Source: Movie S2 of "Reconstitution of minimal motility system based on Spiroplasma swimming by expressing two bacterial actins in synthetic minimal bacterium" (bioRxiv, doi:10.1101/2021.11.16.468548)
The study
The authors work with Spiroplasma eriocheiris, a wall-less, helical, swimming bacterium that infects crustaceans, and with JCVI-syn3.0B (syn3B), a synthetic near-minimal bacterium that is roughly spherical and non-motile. They put Spiroplasma genes thought to be related to swimming into the syn3B genome and examine cell shape and behaviour. The strain called syn3Bsw carries seven of these genes: fibril, five MreB-type bacterial actins (SMreB1 to 5) and one non-annotated conserved gene.

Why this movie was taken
To look at cells partly bound to the glass, in which another part of the cell is free. Left panel: S. eriocheiris; right panel: syn3Bsw. Grey-scale optical microscopy, probably phase contrast (not stated for this movie); no fluorescent marker is described, and cells appear dark on a lighter background. The printed clock runs from 0.0 to 10.0 s over 300 frames, about 0.03 s apart. Scale bar 2 µm.

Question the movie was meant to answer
What does the unattached part of a glass-bound cell do over time in each strain, and how do the two strains compare?

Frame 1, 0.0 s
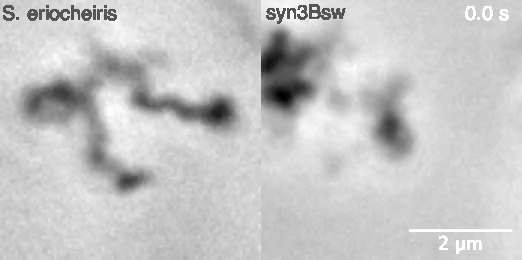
Both bacteria lack a peptidoglycan wall, so their shape depends on the membrane and whatever skeleton lies beneath it. In Spiroplasma, other work describes an internal ribbon of fibril protein and MreB-family actins running along the helix. The cell swims by switching the handedness of its helix: a kink travels down the body, and the body's rotation pushes against the liquid. The MreBs bind and hydrolyse ATP, so they are the likely force source, with fibril probably acting as the scaffold, though how they share the work is unsettled. syn3B normally has neither a helix nor motility, so syn3Bsw tests whether seven genes can supply them. With part of the cell held by glass, swimming cannot carry it away, and shape changes in the free part can be followed.

S. eriocheiris already shows its helical build: a slender arm undulates along nearly 2 µm, while other stretches bend and blur, probably where they rise off the focal plane. Whether this is one cell or several is unclear. The syn3Bsw cell beside a clump is elongated rather than round, with a dense body and a fainter extension that may be its free part. A clear helix is not resolved, and one frame cannot show which parts are attached or moving.

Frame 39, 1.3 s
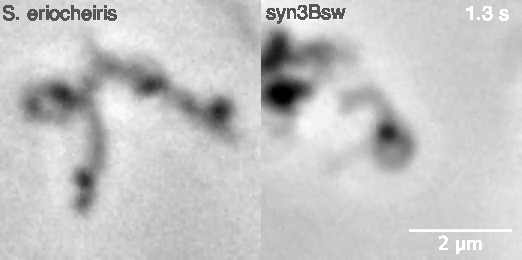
Both strains keep part of the cell in place while the free part turns within fractions of a second. In S. eriocheiris the looped region holds position. The outer half of the short arm leans toward the long arm's side, collapses to a dense dot at 0.3 s, opens on the opposite side by 0.4 s, and repeats this order at 0.8 to 0.9 s. A dot this dark and short is probably the outer half seen end-on, so a bent arm turning about its own axis fits better than shortening or growth. It swings back at about 0.5 s with little depth cue, so some reversal is possible. The long arm goes from zigzag to nearly straight, then gains a dense knot at 1.3 s. Its tail reaches past the dense spot from about 0.1 s, so that spot need not be its end; handedness is not resolved.

In syn3Bsw the faint stretch nearest the clump stays roughly in place, while the free outer end opens into a hook at 0.2 s and again at 1.0 s, each time balling into a dense knot within about 0.1 s. The rounded part is therefore this filament curling back on itself. Active movement is plausible, but thermal bending of a flexible filament is not excluded.

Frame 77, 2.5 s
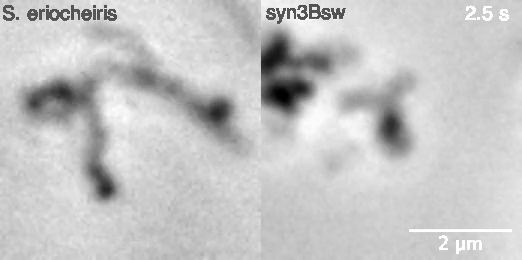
The free outer end of syn3Bsw sweeps round its own shaft and then reverses. Its tip passes from the far end of the curl to the clump side at 1.3 to 1.4 s and again at 2.0 to 2.2 s. From about 2.4 s it goes the other way, past the far end, up the outer side and across the shaft, making the forked outline at 2.5 s. The shaft keeps its general course throughout. A sweep repeated about 0.65 s apart and then reversed is what rotation with switching would give, more than random wobble, though depth and handedness are not resolved.

The outer half of the S. eriocheiris short arm twice more goes through the end-on dot, at 1.6 and 2.3 s, each time from the long arm's side to the opposite side; it leans toward the long arm at 1.9 s and kinks sharply the other way just after 2.3 s. With the passes seen earlier, this fits an outer segment turning in one sense about a mid-arm bend, as a boundary between opposite helix hands would produce. Paired dense spots near the tip are probably helical turns. The long arm straightens from its zigzag by 2.1 s, and a faint strand appears beside it, perhaps another cell.

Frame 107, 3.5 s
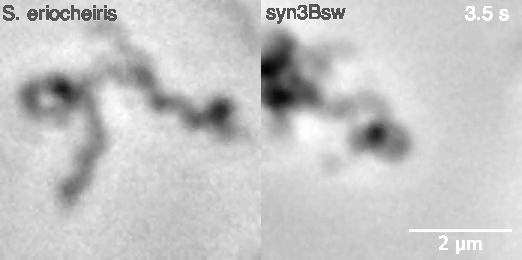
The free end of syn3Bsw completes a round and then repeats its shapes. Its limb, which had crossed the shaft, lies alongside it as a long narrow loop at 2.7 s, one side wavy enough to hint at a helix, and by 2.8 s the tip emerges on the clump side before folding into a knot under a thin arch at 2.9 s. It hooks and arches, then returns to an elongated loop at 3.4 s and almost exactly to the 2.9 s shape at 3.5 s. Two shapes recurring in order about 0.65 s apart, at the same spacing as the earlier sweeps, point to a cyclic drive, probably MreB-driven rotation of the curled segment, more than to thermal motion; one repeat is not proof.

In S. eriocheiris, the long arm's zigzag returns, first near its far dense spot at 3.0 s, then toward the middle by 3.4 s, as if a helicity change spread along the ribbon. The short arm stands as two stacked dense turns from about 2.9 s, collapses to the end-on dot at 3.3 s, and within 0.07 s opens on the side away from the long arm with a sharp mid-arm bend: the same passage, in the same direction, after a longer wait.

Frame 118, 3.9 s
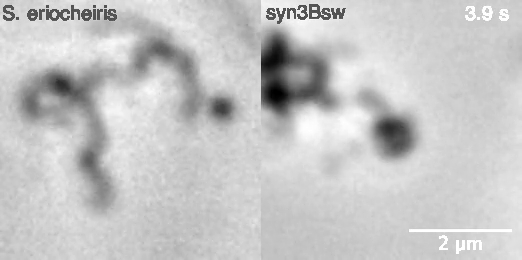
The long arm of S. eriocheiris comes clear of its far dense spot. It keeps its zigzag until 3.7 s, then bends sharply mid-arm by 3.8 s and ends the interval as an arch whose free end lies beside the spot. The spot stays put, round and unchanged, so it is probably a separate body that the arm had been overlapping rather than the arm's glass-held end. The sudden bend fits a local helicity switch. The short arm folds to a right angle on the side away from the long arm at 3.7 s, then reopens at full length and swings past its axis by 3.9 s, pivoting mid-arm; unlike the end-on passes, this return goes through the extended shape.

In syn3Bsw, the knot unrolls into a thin hook at 3.7 s and recloses by 3.8 s, while the shaft's inner end stays in place. Compact shapes now recur within about 0.3 s, which supports repeated turning or curling but not a strictly fixed 0.65 s period. A loop also opens beside the clump, so another cell or segment there moves too.

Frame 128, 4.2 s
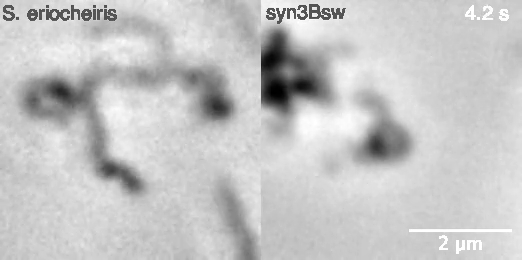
The long arm of S. eriocheiris carries a bend outward along its length, close to what a travelling kink should look like. Its arch barely changes until 4.1 s, then sharpens; within about 0.1 s the corner moves toward the far end as the stretch behind it straightens. The arm's end comes to lie over the stationary dense spot again, which looked the same while the arm was away, so overlap with a separate body remains more likely than a reattached end. The short arm's outer half swings toward the long arm's side about its mid-arm bend, blurs at 4.2 s and returns with paired dense turns, consistent with rotation. Another rod-like cell enters from outside, perhaps swimming.

In syn3Bsw, the tip leaves the knot on the outer side at 3.9 s and forms a limb crossing the shaft at 4.0 s. The curl then opens through a ring into a clear J-shaped hook just before 4.2 s and begins to close at once. This crossed limb, ring and hook repeat the order in which the free end came round at 2.5 to 2.8 s, supporting rotation of the curled end at an uneven pace. The loop beside the clump collapses meanwhile, so movement is not confined to one filament.

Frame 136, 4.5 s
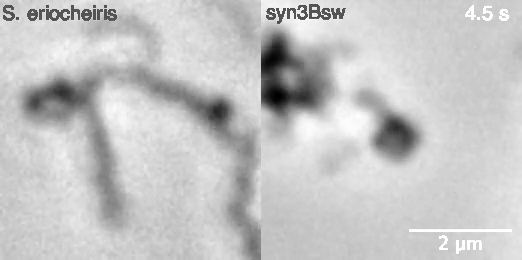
The kink in the S. eriocheiris long arm completes its run. The corner is still sharp near the dense spot just after 4.2 s, is gone by 4.3 s, and the arm behind it is nearly straight by 4.5 s. As it vanishes, the arm's thin tail emerges beyond the spot, as it did before 2.5 s, and points toward the rod-like body, which bends and waves as it moves closer until the two nearly touch. That body came in with its own free end and a clear gap, so it is a second cell rather than this one's continuation. The short arm holds its bend until 4.4 s, then straightens within about 0.07 s and swings onward. Such pause-and-snap timing fits a switch in helicity along the ribbon, though handedness is unresolved.

In syn3Bsw, the filament stays curled, tightening into a dense knot by 4.3 s and loosening into a ring by 4.5 s, without opening into a hook. Its dense part shifts to the outer side as it loosens, as if the coil were still turning. The loop beside the clump reopens and blurs again, so bending recurs there, but unevenly; passive motion remains possible.

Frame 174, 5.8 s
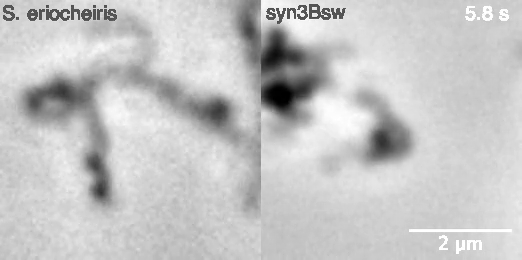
The free arms of S. eriocheiris keep turning, kinking and straightening. The short arm's outer half lies on the side away from the long arm at 4.7 s, realigns by 4.9 s, leans toward the long arm at 5.1 s, passes through the end-on dot at 5.2 s and opens on the opposite side by 5.3 s, the same order as in every earlier pass. It then straightens and ends as two stacked dense turns. This fits a bent arm rotating in one preferred sense, with handedness unresolved. The long arm returns to a zigzag by 5.1 s, forms a corner at 5.3 s and smooths into an arch at 5.6 s. At 4.7 s it passes beside the dense spot and meets the rod-like cell, which continues both ways past the junction and then moves off to the edge of view.

In syn3Bsw, the tip comes up the outer side and crosses the shaft at 4.6 s, leaving an open ring, then forms hooks at 4.9 and 5.1 s with a knot between them. It lies along the shaft as a doubled strand at 5.3 s, opens as a ring at 5.4 s, projects on the clump side at 5.6 s and balls up again. Rotation and refolding of a curled free end fits best; the pace is uneven.

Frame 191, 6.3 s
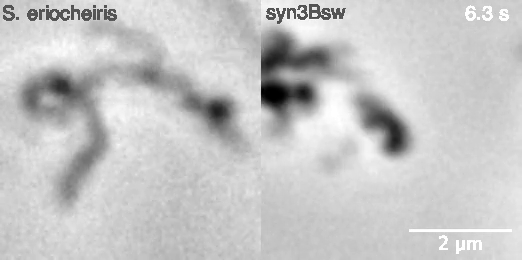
The free short arm of *S. eriocheiris* swings through the line of sight again. Its two dense turns step to opposite sides of the axis at 5.9 s, the outer half leans toward the long arm's side, collapses to the end-on dot at 6.0 s with the arm apparently halved, and within about 0.1 s lies at full length on the opposite side, bent sharply midway. Rotation of the bent outer half explains both the shortening and the rapid recovery better than coiling up. It straightens and bends again to the same side by 6.3 s, so it does not always go on to a full turn. The long arm forms a corner by 6.1 s that relaxes in place, so no travelling kink is visible here, while the looped region holds.

In syn3Bsw, the free filament opens into a hook at 5.8 s; its tip then passes the far end to the clump side by 6.0 s and folds in against the shaft, the reverse of the sweep at 4.5 to 4.6 s. A clear ring follows by 6.2 s, then a short curved rod at 6.3 s. The same segment turning in either sense resembles a driven helix that switches, though neither hand is resolved. Beside the clump, a bowed loop separates into two limbs.

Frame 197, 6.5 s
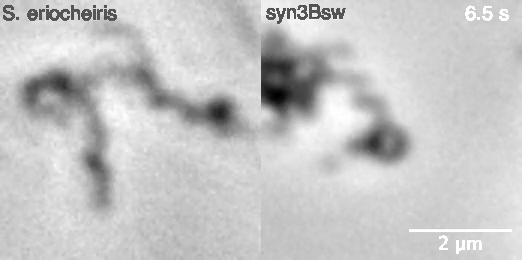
The syn3Bsw filament curls at its outer end while its shaft stays joined to the clump by a faint strand, so the free part is this outer stretch. The curved rod shows a side bulge within 0.03 s, opens into a clear hook by 6.4 s, and closes around a dense tip at 6.5 s, ending as a ring with a projection on the clump side. The strand runs from shaft to clump throughout the curling, so whether the hold is the shaft's inner end or the clump itself is unclear. The shaft ends stepped and fainter, hinting at helical turns or tilt. Smooth, progressive curling fits active bending, but one sweep cannot exclude passive relaxation.

In *S. eriocheiris*, the short arm's outer half swings back into line over about 0.15 s, slower than the earlier snap. A dense node appears there and barely moves along the arm, so it looks like a helical turn or local bend rather than a travelling kink. The long arm regains its zigzag with a sharper corner where a fainter strand meets it, perhaps a crossing cell.

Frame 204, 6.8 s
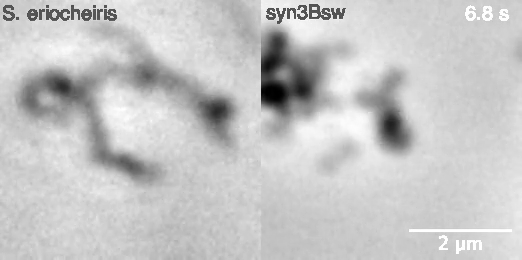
The free tip of syn3Bsw sweeps around the end of its own shaft, in the opposite sense to the sweep at 5.9 to 6.0 s. The ring's projection, on the clump side, shrinks as the ring condenses into a dense knot by 6.6 s; a faint tip passes the far end, appears on the outer side at 6.7 s and keeps going the same way, becoming a limb that crosses the shaft by 6.8 s. If this is one tip, it turns through about two-thirds of a circle in less than 0.2 s, fitting rotation of a curled segment driven by the ribbon better than random wobble. The shaft near the clump fades, probably tilting out of focus.

In *S. eriocheiris*, the short arm's outer half swings steadily about its mid-arm bend toward the long arm's side, then holds from about 6.7 s, while its dense node disappears. The long arm keeps its zigzag until 6.7 s, then nearly straightens within about 0.03 to 0.07 s as its tail again emerges beyond the stationary dense spot. This snap fits a helicity switch that lengthens the arm, and the tail shows once more that the arm extends past the spot rather than ending there.

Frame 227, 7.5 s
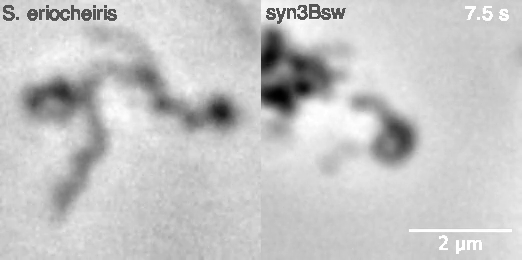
The free part of syn3Bsw now repeats a whole series of shapes, the best evidence yet for a cyclic drive. The knot with a limb crossing the shaft opens into a ring by 6.9 s and a hook at 7.0 s, condenses at 7.1 s and opens into a hook again at 7.3 s. The tip then runs past the far end and up the outer side, in the same sense as at 6.6 to 6.8 s, to remake the crossed knot by 7.4 s and the ring by 7.5 s, about 0.6 s per round. This fits a curled segment turning about the shaft, probably driven by the MreB–fibril ribbon. The shaft's inner end holds position yet looks separate from the clump at 7.3 s, so the hold is probably this inner end. A neighbouring filament straightens and refolds.

In *S. eriocheiris*, the short arm's outer half swings back, aligns at 7.3 s and kinks to the opposite side by 7.4 s, again pivoting mid-arm but at full length, without an end-on dot. The long arm stays nearly straight, its tail past the dense spot, until 7.1 s; the tail then withdraws as the zigzag returns, as expected if recoiling shortens one continuous cell.

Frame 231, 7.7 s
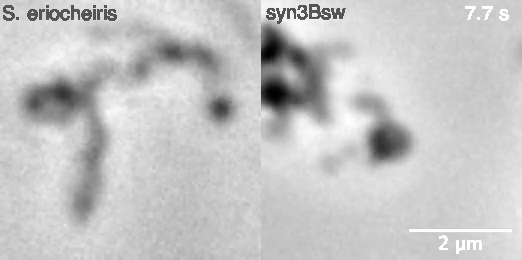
The *S. eriocheiris* long arm flips from its low zigzag to a high arch in a burst that fits stored twist being released as part of the ribbon switches helicity. The zigzag barely changes until 7.6 s; then, in under 0.1 s, the stretch next to the dense spot straightens, a sharp corner forms, and the arm bows away from the short arm. Dense turns still run along the arch, so the helix axis has bent without the coil being lost. The spot stays put as the arm lifts off it, leaving at most a faint link, as at 3.9 s; this repeat favours a separate body that the arm merely overlaps. The short arm's outer half meanwhile swings back more slowly, easing its mid-arm bend.

In syn3Bsw, the ring opens into a hook within about 0.03 s, holds it for roughly 0.1 s, then closes into a dense knot while its inner end stays put. This is almost frame for frame what followed the ring at 6.9 s, about 0.63 s earlier, so the repeat now covers the crossed knot, ring, hook and knot in order. That strengthens the case for a driven cycle. A filament at the clump's edge also swings outward.

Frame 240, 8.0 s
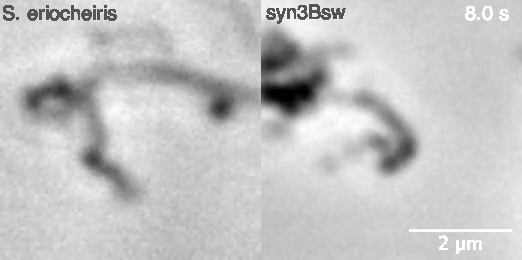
The *S. eriocheiris* short arm builds a kink rather than merely swinging: paired dense turns appear in its outer half by 7.8 s, the inner one moves steadily toward the base until 7.9 s, and the arm bends sharply there by 8.0 s, carrying the outer half toward the long arm's side. The node moves inward by about 0.4 µm in 0.17 s, as a helicity boundary travelling from the tip might; a rotating helix could also make its turns seem to travel, and handedness is unresolved. The long arm straightens beyond its mid-arm corner within about 0.03 s, keeps that corner in place until 7.9 s, then loses both corner and dense turns as it becomes a smooth arch. It runs past the dense spot with a clear gap at 7.8 s, so the spot is a separate body and the arm's outer end is free.

In syn3Bsw, the knot stays closed until 7.8 s, then uncoils progressively into a long hook over roughly 0.15 s, slower than its previous opening. The inner end holds position, with a faint strand again reaching the clump, while a filament there folds back inward. Active uncoiling fits, though elastic relaxation remains possible.

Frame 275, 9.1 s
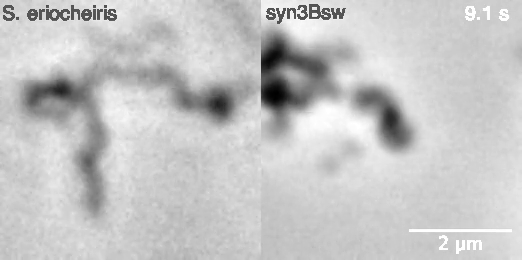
The free part of syn3Bsw fully uncoils, rewinds and then turns first one way and back, showing that the cell is a flexible filament about 3 µm long. The hook opens into an S-shaped curve at 8.1 to 8.2 s, and by 8.4 s the outer stretch is packed into a dense knot beyond a short shaft. The tip then crosses the shaft at 8.7 s and moves down the outer side to reach the clump side by 8.8 to 8.9 s. It reverses there, passing the far end and the outer side and lying folded along the shaft by 9.1 s. A reversal within about 0.1 s fits rotation that switches sense, as a helix changing hand would give, though handedness is not resolved.

In *S. eriocheiris*, the short arm's outer half passes through the end-on dot at 8.1 s, again from the long arm's side to the other, and is back toward the long arm by 8.4 s. A node near its tip then lies nearer the base by 8.5 s as the bend sharpens. At 8.9 s it crosses over at nearly full length. The long arm is a smooth arch at 8.0 and 8.7 s and straighter at 8.2 and 8.9 s, a rough 0.7 s repeat. It clears the dense spot, overlaps it again, and steps sharply beside it by 9.1 s.

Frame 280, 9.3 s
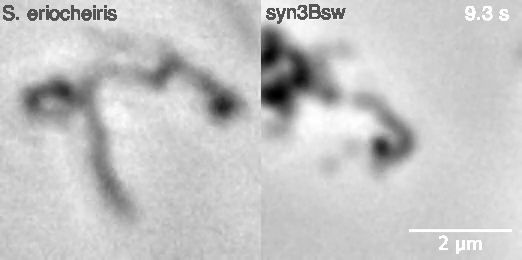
The *S. eriocheiris* long arm carries a kink inward, away from the dense spot, as a moving helicity boundary would. The step beside the spot at 9.1 s gives way to a sharp zigzag kink farther along the arm by 9.2 s, and the kink ends about 0.4 µm nearer the looped region, leaving a straighter stretch behind it. That stretch lies over the spot without a gap, which is overlap in projection, since the arm had cleared the spot moments before. An inward path fits a kink starting from the free end, the opposite direction to the one at 4.2 s. The short arm loses its node and swings smoothly to the long arm's side, becoming a gentle arc. The long arm is now kinked rather than arched, so any coupling between the arms looks loose.

In syn3Bsw, the segment folded along the shaft comes round onto the clump side, showing as a ring and then a hook with a dense tip within about 0.07 s, while the inner end holds. This is the same crossed limb, ring and hook order as at 7.4 to 7.6 s, so it looks like the end of a turn rather than the release of a held knot. No travelling kink is resolved. Filaments in the clump refold independently.

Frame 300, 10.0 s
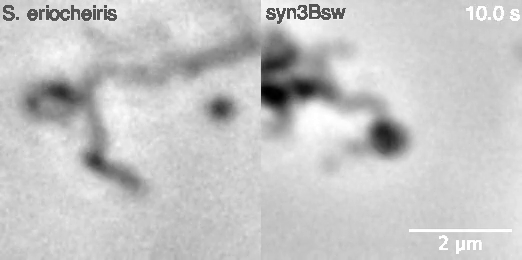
The free tip of syn3Bsw goes round again in the same sense, strengthening the case for a cyclic drive. The hook winds into a dense coil by 9.4 s, with a tip projecting toward the clump side; the tip points away from the shaft at 9.5 s and stands on the outer side by 9.6 s, the same order as at 6.5 to 6.8 s. A thick curved rod follows, probably the tip folded along the shaft, then the hook returns at 9.9 s, about 0.6 s after the last one, and recoils by 10.0 s, when a strand links the shaft to the clump.

In *S. eriocheiris*, a dense node near the short arm's tip at 9.6 s lies closer to mid-arm by 9.7 s and becomes a sharp bend by 10.0 s, again resembling an inward-moving kink. The long arm leaves the dense spot, and a second inward kink runs about 0.5 µm toward the looped region between 9.6 and 9.8 s before the arm straightens and its free end swings away. The spot is left behind unchanged.

Both strains thus turn and bend repeatedly while partly held, syn3Bsw by rotating a curled end in either sense, *Spiroplasma* by rotating and kinking along a clearer helix. Handedness remains unresolved.

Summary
Both wall-less bacteria keep turning and reshaping the parts of their cells that are not held. In *Spiroplasma*, other work attributes such motion to switching of helix handedness by an internal fibril–MreB ribbon (PMC8432965); neither ribbon nor handedness is visible here.

In *S. eriocheiris*, the looped region stays put for 10 s while two arms move. The short arm is bent midway, and its outer half passes eight times through an end-on dot (0.3, 0.9, 1.6, 2.3, 3.3, 5.2, 6.0, 8.1 s), always from the long arm's side to the other. This fits rotation in one preferred sense, fast at first and halting later, with back-and-forth swings between. The long arm alternates between zigzag, arch and nearly straight, often snapping within 0.1 s. Kinks seem to travel outward near 4.2 s and inward near 9.2 and 9.7 s. The dense spot is a separate body: it keeps its place and darkness whenever the arm leaves it.

In syn3Bsw, the inner end of a roughly 3 µm filament holds position while the curled outer end sweeps around the shaft, forming knots, crossed limbs, rings and hooks. It turns one way at 2.4–2.5, 6.6–6.8, 7.3–7.4, 8.9–9.1 and 9.5–9.7 s, and the other way at 1.3–1.4, 2.0–2.2, 5.9–6.0 and 8.7–8.9 s. Rounds take about 0.6 s when they follow one another.

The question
The movie answers most of this. The unattached part keeps moving in both strains, and the motion is largely rotation. *S. eriocheiris* turns a bent arm about its axis, with kinks and snaps along a visibly undulating body. syn3Bsw turns a curled end about its shaft and reverses sense (2.2–2.4, 6.0–6.6, 8.9 s). The strains share fast, repeated turning at a similar pace. They differ in form: travelling kinks are suggested only in *Spiroplasma*, and no regular helix is resolved in this syn3Bsw cell. Directed sweeps and recurring shape order favour a drive over thermal wobble. In a companion movie, unmodified syn3B cells keep nearly the same outlines for 5 s, while *Spiroplasma* cells and syn3Bsw filaments change theirs, so the added genes are needed for this behaviour. One field per strain, projection and uncertain attachment points leave handedness and mechanism unproven.

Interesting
1. Dense nodes on the *Spiroplasma* short arm move from near the tip to one mid-arm site, where the arm then bends (7.8–8.0, 8.3–8.6, 9.6–10.0 s), at roughly 2–3 µm/s. Kinks in *S. citri* were measured at about 12 µm/s (PMC9663586), so these may be slowed by the held region, or be helical turns that only appear to travel as the arm rotates. Moderately sure of the site, less of the cause. Test: image glass contacts by interference reflection and track helix handedness in three dimensions.

2. Shapes recur after about 0.6 s in syn3Bsw and 0.7 s in the early *Spiroplasma* turns. A shared MreB ATPase rate might set the pace, or this may be coincidence. Low confidence, with few repeats. Test: measure many cells, deplete ATP, and mutate the MreB ATPase sites.

3. This syn3Bsw cell winds its end into compact coils, while other syn3Bsw cells in companion movies are extended, wavy filaments. Being held at one end, or an uneven ribbon, may favour curling. Fibril may not be the motor, since particular MreB pairs are enough for helicity switching in syn3B (PMC13310577). Curling is clear; the cause is a guess. Test: compare held and free cells of one strain, cryo-electron tomography, and strains carrying fewer of the genes.

